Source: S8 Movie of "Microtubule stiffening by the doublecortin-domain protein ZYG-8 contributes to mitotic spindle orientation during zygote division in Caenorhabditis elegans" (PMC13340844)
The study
The authors film one-cell C. elegans embryos during their first mitosis and change the level or function of ZYG-8, the worm's only Doublecortin-family protein (human relative: DCLK1), by RNAi, a temperature-sensitive mutant or overexpression. They test what it does to microtubules and to the mitotic spindle.

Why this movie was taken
It is the live example of a zyg-8(RNAi)-treated embryo (RNAi by feeding, 96 h), to be compared with a control RNAi embryo filmed the same way (S9 Movie). Single panel, one greyscale channel: GFP::TBB-2 (beta-tubulin) labels microtubules, both those of the spindle and the astral ones radiating from the spindle poles. Super-resolved confocal microscope (Nikon AX, NSPARC detector), spindle plane, 0.115 µm per pixel, about 1.99 s per frame according to the methods; 77 frames, so about 2.5 min; playback 10 times accelerated. No clock or scale bar is visible in the frames seen.

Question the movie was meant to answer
What do astral microtubules look like, and how do they and the spindle behave over time, in a living embryo with reduced ZYG-8?

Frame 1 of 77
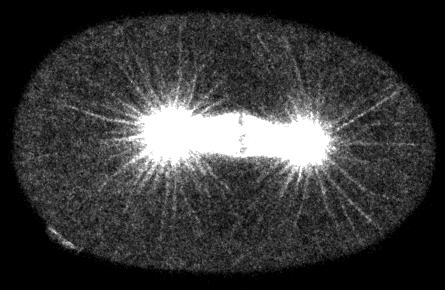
The zygote is in metaphase or very near it. A thin, broken gap crosses the middle of the spindle where aligned chromosomes probably exclude GFP::TBB-2, and no separated chromosome sets are visible. Two centrosomes nucleate the spindle microtubules, which capture and align chromosomes, and the astral microtubules, whose plus ends grow and shrink through the cytoplasm. Normally, astral tips reaching the cortex engage force generators containing dynein. Stronger posterior pulling shifts the spindle off-centre, then rocks and elongates it in anaphase, so the first division is unequal.

The spindle already lies roughly along the long axis. If the small tubulin-rich body at one edge is a polar body, that end is anterior and the spindle sits slightly toward the posterior, as expected by this stage. Both asters are well formed: many fibres fade partway, which may mean they leave the focal plane, but several from the posterior pole extend to or near the cortex. Most look straight, and a few curve gently.

Earlier mutant work linked ZYG-8 to microtubule assembly and anaphase spindle positioning. Depletion could therefore alter astral length, dynamics or rigidity, and the forces transmitted to the spindle. One frame, without the control, cannot separate these. Display saturation also hides microtubule density within the spindle.

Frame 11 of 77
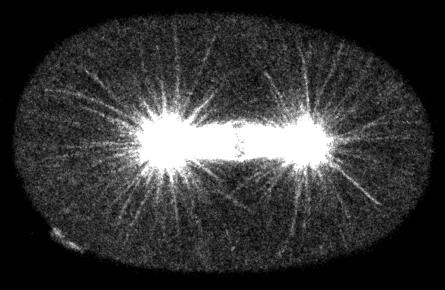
The zygote is still at late metaphase, or perhaps at the very start of anaphase, after about 20 s. The spindle's middle loses its bulge and becomes more cylindrical from about frame 8. By frame 11 the chromosome gap is wider and more ragged, but no separated sets are visible. This could be sister chromatids just loosening, or the plate rotating relative to the focal plane. The spindle's initial slight tilt levels mainly because the anterior pole shifts sideways, while pole spacing changes little. This small adjustment is not yet rocking or anaphase elongation.

The astral microtubules turn over much faster. Fibres extend, vanish and are replaced between sampled frames, as expected from dynamic instability, although leaving focus can look like shrinkage. Long anterior fibres now approach the cortex, and one curves clearly, while a posterior one stays straight. Bending suggests compression or lateral drag. Reduced rigidity after ZYG-8 depletion is possible, but testing it needs the control.

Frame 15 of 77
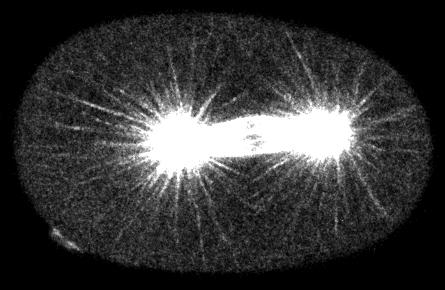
The spindle is now being displaced posteriorly and is starting to elongate, so the zygote is probably entering anaphase. Over about 8 s the posterior pole advances about 2–3 µm (assuming a ~50 µm embryo), while the anterior pole follows roughly half as far and the chromosome gap moves with them. Net posterior pull probably drags the whole spindle while stretching it. The posterior pole also swings away from the polar-body side, tilting the axis; a single swing is not yet rocking. The gap breaks into streaks along the spindle axis, perhaps as chromatids loosen, but two chromosome sets are still not resolved.

The long posterior fibre appears to grow about 3 µm over the first 4 s and reach the cortex by frame 13. It stays near there in frame 14, then looks shorter and curved in frame 15. That suits growth, brief cortical contact and catastrophe, though loss of focus is possible. Cortical reach therefore persists despite zyg-8(RNAi), and its effect still needs the control.

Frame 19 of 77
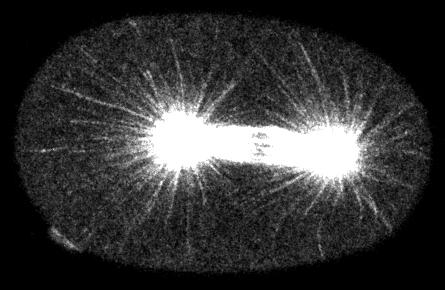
The spindle has begun to rock. The posterior pole's swing away from the polar-body side peaks near frame 16 and reverses, carrying it back about 2 µm in 6 s across the long axis, while the anterior pole moves slightly the opposite way, so the axis turns by roughly 8°. Cortical pullers on opposite flanks are probably gaining the upper hand in turn; in wild-type zygotes such oscillations accompany anaphase onset. Posterior advance slows to about 1 µm, but pole spacing keeps growing at about 0.1 µm/s, to nearly 17 µm. The gap also widens along the axis as streaks. Steady elongation with a widening gap fits early anaphase, although separated chromosome sets cannot be resolved in the saturated spindle.

Several posterior astral microtubules span the distance to the cortex on the side the pole approaches. One is gently curved in frames 16–17, straight in frame 18 and kinked in frame 19, and a neighbour is also bent, which suggests compression between the advancing pole and cortex, or lateral drag. Without ZYG-8, fibres might buckle more easily, but that needs the control. Rocking at least shows that sizeable cortical forces still reach the spindle.

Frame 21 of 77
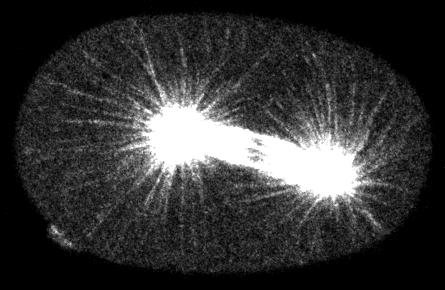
The posterior pole's swing toward the polar-body side nears its end, which makes this clear rocking rather than a small correction. The pole travels about 2 µm in 4 s, fastest between frames 19 and 20 and slower by frame 21, while the anterior pole moves about 0.5 µm the opposite way, so the spindle turns by another 9° or so, to about 13°. Pole separation briefly stops growing, so sideways force now dominates. Probably dynein on the approached flank is winning, as each motor's engagement unloads its neighbours and helps them stay attached, until elastic resistance catches up. The gap turns with the spindle as one streaked band; saturation still hides any separated chromosome sets.

The kinked posterior fibre, or one replacing it, is nearly straight in frame 20 and bent again in frame 21, while the pole-to-tip distance falls with its tip still near the cortex. Shortening fits depolymerisation during cortical pulling; brief straightening weakens the idea of steadily building compression. Some trailing fibres also curve, probably from drag. Whether ZYG-8 loss exaggerates this bending needs the control.

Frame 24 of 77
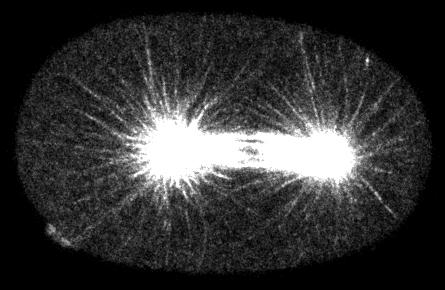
The spindle completes a swing and reverses, and its anterior pole turns first. The anterior pole begins moving back by frame 22, while the posterior pole is still paused near the polar-body flank; the posterior pole then returns about 1.5 µm across the long axis in 4 s. The anterior pole travels about 1.5 µm the opposite way, bringing the axis from roughly 12° to nearly level. Both asters now seem to be pulled laterally in opposite directions. The rigid spindle could instead transmit torque, but a lead of about 2 s by the anterior pole does not suit an end that is simply dragged by the posterior one. Reversal probably follows motor detachment as stretched spindle and astral microtubules resist further travel.

Pole spacing barely changes, but the streaked gap widens slightly along the axis. Early chromatid separation is plausible, though paired sets remain unresolved.

The previously bent posterior fibre, or its replacement, is straight and near the cortex in frames 23–24, as the pole retreats. That revives compression as a cause of its bending. Short fibres beneath the anterior half-spindle also curve, probably from drag; any ZYG-8 effect still needs the control.

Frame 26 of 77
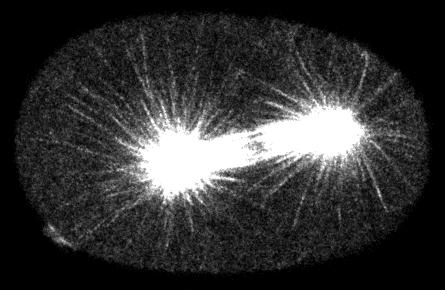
The spindle swings on past level, with both poles moving in opposite directions across the embryo's axis. The posterior pole travels about 2.5 µm away from the polar-body side at a fairly steady pace, while the anterior pole shifts about 1 µm the other way, slightly slower than before. The axis turns about 12° in 4 s, and pole spacing grows by less than 0.5 µm. Opposing cortical pulls are probably at work at the two ends, though a rigid spindle could also transmit torque. The streaked chromosome gap turns with the axis, still without resolved sets.

Bending again appears on the flank the posterior pole approaches: one fibre straight in frame 24 is kinked near its tip by frame 25 and curved by frame 26, and a neighbour hooks at a bright cortical spot. This supports compression or sideways tip dragging. The trailing fibre on the polar-body flank keeps its length as its tip draws back from the cortex, so it is probably no longer firmly attached there. Any ZYG-8 effect on bending still needs the control.

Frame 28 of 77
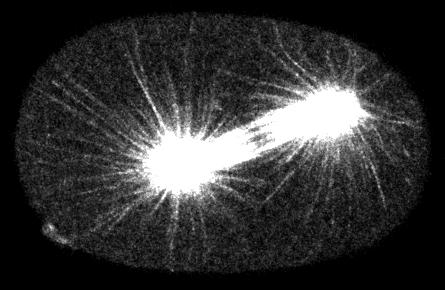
The spindle's swing continues, but it now pivots about its anterior end. The posterior pole moves another 2 µm away from the polar-body side, slower than before, while the anterior pole reaches the end of its sideways travel by about frame 27. The axis tilts to about 18° with little change in pole spacing. Cortical force on the posterior aster could drive this part of the swing alone. Alternatively, the anterior aster has its own pull that ends sooner, since it also turned first at the previous reversal. The streaked chromosome gap still shows no resolved sets.

Astral fibres on the approached flank are again curved. One keeps its tip near the cortex but displaced toward the anterior, and the hooked fibre fades or is replaced by shorter, kinked ones. On the trailing flank, a fibre now lengthens by about 1.5 µm as its tip stays put and the pole retreats, probably by plus-end growth. Long anterior fibres also appear to extend about 3 µm toward the cortex, so substantial growth persists in this zyg-8(RNAi) zygote.

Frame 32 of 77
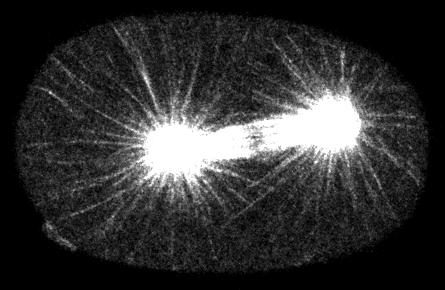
The spindle reaches the end of its swing and reverses, so rocking continues with little elongation. The posterior pole slows and turns around frames 29–30, then returns about 1.3 µm toward the polar-body side, mostly between frames 31 and 32. The anterior pole, which turned about 3 s earlier, moves about 1.5 µm the other way, and the tilt halves to roughly 9° with almost no change in pole spacing. Motor detachment and elastic recoil probably start the return. The anterior lead and a long anterior fibre reaching the approached cortex make an anterior pull possible, though none is seen directly.

The streaks in the chromosome gap merge into a more transverse, compact band, but its overall width along the axis stays near 2 µm. Because only the dimmest part of a saturated spindle is visible, this change of texture neither supports nor excludes separating chromosomes.

Below the spindle, an inward-pointing posterior fibre lengthens by about 3–4 µm over 8 s while staying nearly straight. Bending is therefore not universal in this zyg-8(RNAi) zygote, and local load probably matters.

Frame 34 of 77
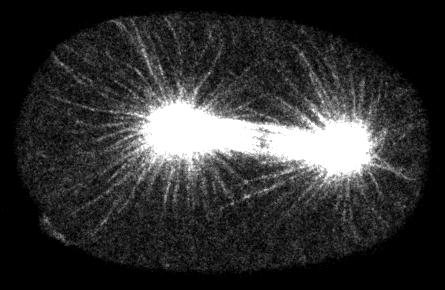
The spindle swings quickly back through level, with both asters moving in opposite directions across the zygote. The posterior pole travels about 3 µm toward the polar-body side and the anterior pole about 2 µm the other way, at similar speed in both halves of the 4 s, turning the axis about 15°. Pole spacing grows by roughly 1 µm, mostly by posterior advance, so elongation may be resuming. A compact gap persists, but segregation is still unresolved.

An inward-pointing posterior fibre turns by about as much as the spindle while staying nearly straight, its tip swinging toward the spindle. The aster therefore seems to rotate with its pole, with that tip not firmly anchored. By contrast, a posterior fibre reaching the cortex ahead of the approaching pole shortens and bends, and an anterior fibre hooks along the approached cortex. This strengthens the link between bending and cortical contact, through compression or sideways tip dragging; any zyg-8(RNAi) effect needs the control.

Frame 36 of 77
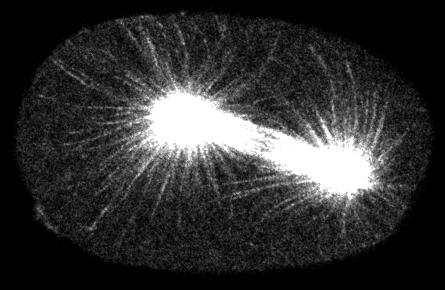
The spindle keeps swinging toward the polar-body side, but mainly the posterior end sustains the motion. The posterior pole moves another 2–2.5 µm sideways, slowing a little. The anterior pole moves about 1 µm the opposite way and slows more, so the axis turns another 10° or so to roughly 16° with little change in pole spacing. As near frame 28, the anterior end finishes its travel first. Pulling on the posterior aster may drive the late swing, or the anterior aster's own pull may simply end sooner. The compact gap breaks into axial streaks again, so its shape may vary with turning or focus and does not establish segregation.

The bent posterior fibre at the cortex persists to frame 35 and is gone by 36, through depolymerisation or loss of focus. On the trailing flank, a long fibre curves while its tip stays within about 2 µm of the cortex and the pole retreats. It probably lengthens by plus-end growth, and drag could bend it, so compression is not required here. Any zyg-8(RNAi) effect still needs the control.

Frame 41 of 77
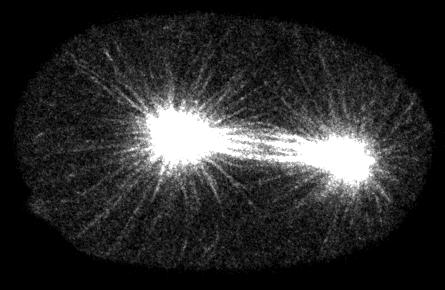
The zygote is in anaphase, and its midzone becomes visible. The streaks mid-spindle lengthen over the last 6 s, and by frame 41 several parallel microtubule bundles span roughly 8 µm, with clear gaps between them. This is the array left between the half-spindles as chromosomes part and tubulin there thins. Its sudden appearance need not mark the start of segregation: poles have been moving apart steadily since about frame 8, and the midzone is only now dim enough to escape display saturation. Chromosomes are unlabelled, so the moment of chromatid separation remains unseen.

Rocking continues. The posterior pole travels about 1 µm further, pauses near frames 37–38 at about 20° tilt, then returns about 2 µm, mostly between frames 39 and 41. The anterior pole turns about 2 s earlier and moves about 2 µm the other way, so the tilt falls to about 8°. Pole spacing grows by less than 1 µm.

An inward-pointing posterior fibre curves at the swing's peak with its tip lagging, and its neighbours look straighter during the return, which supports drag. A roughly 15 µm anterior fibre reaches near the cortex in frame 40 but is gone 2 s later, too fast for ordinary shrinkage, so it probably left focus. Any zyg-8(RNAi) effect still needs the control.

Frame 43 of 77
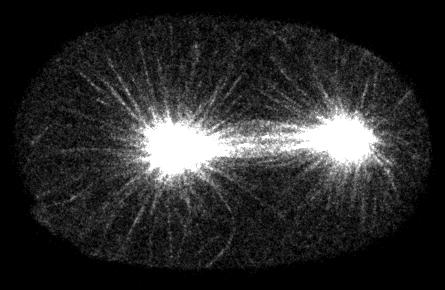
The spindle swings rapidly through level, with both poles at steady speed and in opposite directions. The posterior pole moves about 2.3 µm away from the polar-body side and the anterior pole about 1.2 µm toward it, turning the axis roughly 10° in 4 s. Pole spacing barely changes, so lateral force still dominates over elongation. The midzone keeps dimming and the dense half-spindles draw back from it, while faint outer bundles bow outward. This fits tubulin thinning between separating chromatids, so anaphase continues, although the hazier look could also come from the spindle rolling through focus.

On the flank the anterior pole approaches, an astral fibre of about 14 µm bows strongly, its far end turning toward the anterior at the cortex. It was already curved in frame 41, where it appeared in pieces. Compression against the cortex or sideways tip dragging is likely. On the trailing flank, long fibres stay straight and their tips follow the pole, so they are probably not anchored. This contrast again ties bending to cortical load; whether ZYG-8 depletion exaggerates it needs the control.

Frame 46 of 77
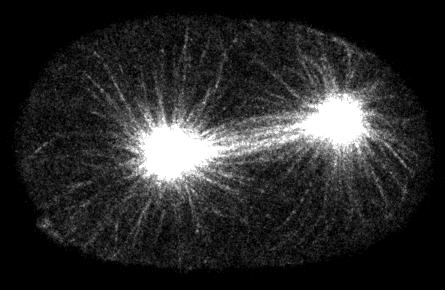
The spindle finishes another swing, and again its posterior end does most of the moving. The posterior pole travels about 2 µm away from the polar-body side, slowing from 1 to 0.5 µm per frame. The anterior pole shifts only about 0.5 µm the other way. The axis tilts to about 10° with almost no elongation, and the slowing probably means cortical pull is now being balanced by elastic resistance.

The midzone bundles sharpen again in gently bowed arrays, with no transverse gap, while the midzone as a whole keeps dimming and widening to roughly 10 µm. Focus may explain the sharpness, but not the steady thinning, which supports continuing anaphase though chromosomes remain unseen.

The strongly bowed anterior fibre is gone by frame 44, too fast for ordinary shrinkage, so it probably left focus. Behind the retreating posterior pole, some fibres reach further toward the cortex and look fairly straight, consistent with plus-end growth, but others sweep toward the anterior as long arcs in frames 45–46. Shorter fibres on the approached flank look wavy. Bending thus no longer follows only the loaded side; drag on trailing fibres or their tips is likely. Attributing it to ZYG-8 depletion needs the control.

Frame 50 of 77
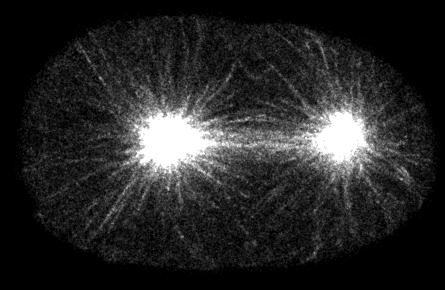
The zygote appears to be starting cytokinesis while its spindle still rocks. A shallow dent develops gradually in the cortex over the midzone, on the side away from the polar body, and is clearest in frame 50. If it deepens, it is the furrow, where actomyosin contracts; a transient cortical ruffle is possible. The tubulin-dense half-spindles draw back from each other throughout the interval, widening the midzone by about 2.5 µm with almost unchanged pole spacing. This fits kinetochore-microtubule shortening and strengthens the case for anaphase, though fading tubulin within the midzone would look similar.

The spindle turns at about frame 47, then swings with increasing speed. The posterior pole moves about 2 µm toward the polar-body side and the anterior pole 1.3 µm the other way, bringing the axis nearly level.

Several fibres on the posterior flank being approached are already long arcs in frames 47–48, before the pole has moved far, so compression by its approach did not start their curvature. Others bend or crumple near the cortex in frames 49–50, which does suggest compression. One fibre behind the posterior pole also hooks at the cortex, so sideways tip dragging remains possible. Any zyg-8(RNAi) effect needs the control.

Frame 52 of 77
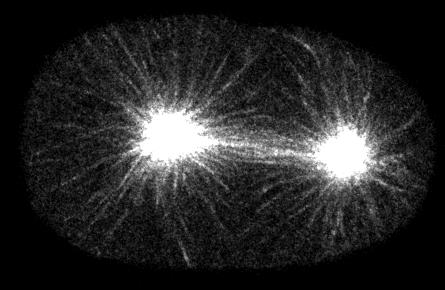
The spindle carries on with the same swing, now past level, and its posterior end does most of the moving. The posterior pole travels about 2 µm toward the polar-body side at a steady pace, while the anterior pole shifts only about 0.5 µm the other way. The axis tilts by about 6° with pole spacing unchanged, so lateral pulling, probably on the posterior aster, still outweighs elongation. Midzone bundles turn with the spindle and keep spanning the wide gap between half-spindles, consistent with anaphase.

The cortical dent persists without clearly deepening, making an early furrow more plausible than a brief ruffle.

On the flank behind the posterior pole, a long fibre now arcs toward the anterior along the cortex, and another kinks midway. Simple compression by an approaching pole cannot explain these, weakening the rule that bending follows the loaded side. Tip dragging or cortical flow toward a furrow could contribute; ZYG-8's role still needs the control.

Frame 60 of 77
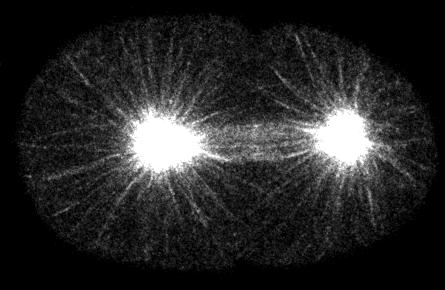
The zygote is now in cytokinesis: the dent deepens into a notch, and by frame 60 a shallower one appears on the polar-body flank. This settles the earlier doubt in favour of a furrow. Actomyosin is probably constricting the cortex unevenly, as is known in wild-type zygotes. The furrow lies over the midzone and posterior of mid-embryo, so the division is set to be unequal despite zyg-8(RNAi).

Rocking persists but weakens. The posterior pole drifts about 1 µm further toward the polar-body side, turns at frames 55–56, then swings back about 3 µm. The axis peaks near 8°, against roughly 20° around frames 29 and 38, and passes level by frame 60. Pole spacing grows by about 1 µm, mainly by anterior displacement. The midzone broadens into a hazy band, perhaps partly through spindle roll.

The arcing posterior fibre is gone by frame 55. Fibres on the flank the posterior pole approaches now look mostly straight, so approach alone does not dictate bending.

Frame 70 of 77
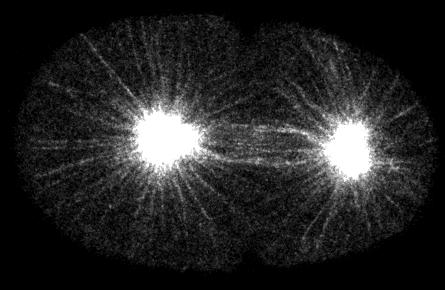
The zygote continues cytokinesis while its spindle rocking dies down. Both notches deepen over the midzone, and the one on the polar-body flank partly catches up, so actomyosin now constricts from both sides. The posterior pole stalls around frames 62–63, then moves about 2 µm toward the polar-body side, fastest after frame 67. The anterior pole shifts only about 0.5 µm the other way, so the axis tilts just 4° or so. Cortical pulling is probably weakening or becoming more balanced.

The midzone sharpens into separate bundles and widens by roughly 1.5 µm as the dense half-spindles draw apart, while one outer bundle bends toward the displaced posterior pole. The posterior tubulin mass becomes about 1 µm narrower along the spindle axis and very slightly taller across it. This may be the centrosome flattening under microtubule pulling, known for the posterior centrosome in wild type [PMC13643532], although loss of spindle tubulin on its inner side would also narrow it and saturation hides its core.

A long anterior fibre reaches the cortex nearly straight by frame 70. Posterior fibres on the approached flank, straight through about frame 67, curve slightly by frame 70, again consistent with load; ZYG-8's contribution needs the control.

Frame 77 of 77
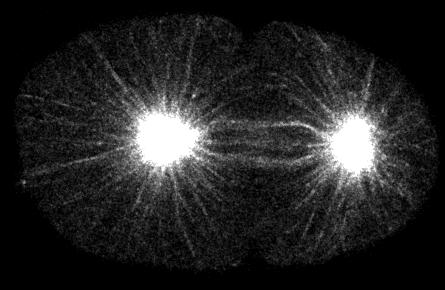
The zygote nears the end of spindle rocking while cytokinesis remains incomplete. The posterior pole drifts about 0.5 µm further toward the polar-body side, turns around frame 72, then returns about 1 µm; the anterior pole barely moves. The axis nearly levels and pole spacing grows by less than 0.5 µm, so lateral cortical pulls are probably weaker or better balanced. The furrow notch opposite the polar body sharpens and advances slowly, by about 0.5 µm, while the other side does not clearly move. The half-spindles draw back slightly further, and the midzone keeps dimming.

Two outer midzone bundles now stand out, bowing around a dimmer core and converging on the posterior pole. Their curvature persists as the pole recentres, so displacement alone does not explain the earlier bend; chromosomes between them may help shape it.

An anterior fibre, or successive ones, reaches near the cortex from frame 73 onward, and a straight posterior fibre extends toward the approached flank by frames 75–77. Long astral growth thus persists despite zyg-8(RNAi). Bending occurs repeatedly but inconsistently, so judging ZYG-8's contribution requires the control.

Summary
Two centrosomes nucleate the spindle and astral microtubules, whose tips grow and shrink and can engage cortical force generators, known from other work to include dynein. At 0 s the zygote is at or near metaphase. Poles begin to separate at about 15–20 s, and by 28 s the spindle has moved posteriorly. It rocks from roughly 35 s, with tilts near 20° around 56 and 74 s, smaller swings afterwards, and a nearly level axis at 151 s. Swings probably reflect alternating cortical pulls and recoil. Pole spacing grows steadily from about 15 to 21.5 µm.

Early elongation with a widening streaked gap suggests that anaphase began within the first 30 s or so, although chromosomes are unlabelled. Midzone bundles emerge from display saturation only at about 80 s, and the half-spindles then draw apart. A cortical dent over the midzone is clear by 98 s, a second by 117 s, and both deepen. The furrow lies posterior of mid-embryo, setting up an unequal division that is still incomplete when the movie ends.

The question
The movie answers partly. Long astral microtubules still grow to the cortex (frames 13, 70, 73–77), and many curve, kink or hook (19, 26, 34, 43, 45–52), while others stay straight (32, 60, 77). The spindle shifts, rocks, elongates and settles, so substantial forces reach it. The control movie is broadly similar: it elongates from about 13.5 to 20.7 µm over the same duration, rocks, and also has curved posterior fibres. A coarse curvature comparison of short in-focus fibre stretches showed no clear difference. The control rocks less, though: its largest tilt is about 14° against 20°, and its anterior pole sweeps only about 1.3 µm sideways against 5 µm here. Reduced fibre rigidity is compatible with these frames but not shown by them. With one embryo per condition, these differences cannot be assigned to ZYG-8, nor is it known how much remains. Fibres leaving focus limit lifetime estimates, and saturation hides spindle density.

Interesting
1. The poles swing in opposite directions, but the anterior pole moves less and turns about 1–3 s before the posterior at successive reversals (frames 21, 28, 37, 46, 53, 60). Its stalls while the posterior continues are part of this lead. Simple passive dragging by the posterior pole does not predict it, so separate anterior pulling or spindle bending may contribute. I am fairly sure of the pattern, less of the cause. Tracking both poles in 3D and cutting the midzone or ablating one aster would test it.

2. Some posterior fibres arc or kink on the flank the pole is leaving (45–46, 50–52), one running anteriorly along the cortex. Cortical flow, drag or motors may bend them. Confidence is low to moderate. Imaging tubulin with cortical myosin or dynein, and reducing either, would separate these.

3. Two outer midzone bundles bow around a dim core and converge on the posterior pole (70–77), whereas the control midzone ends with a bright central band and no such pair. Separating chromosomes might shape them, or they could be bundles under compression; focal plane may also differ. The shape is clear, but its cause is a guess. Labelling chromatin and the midzone bundler SPD-1, laser-cutting one bundle and filming more control embryos would test this.

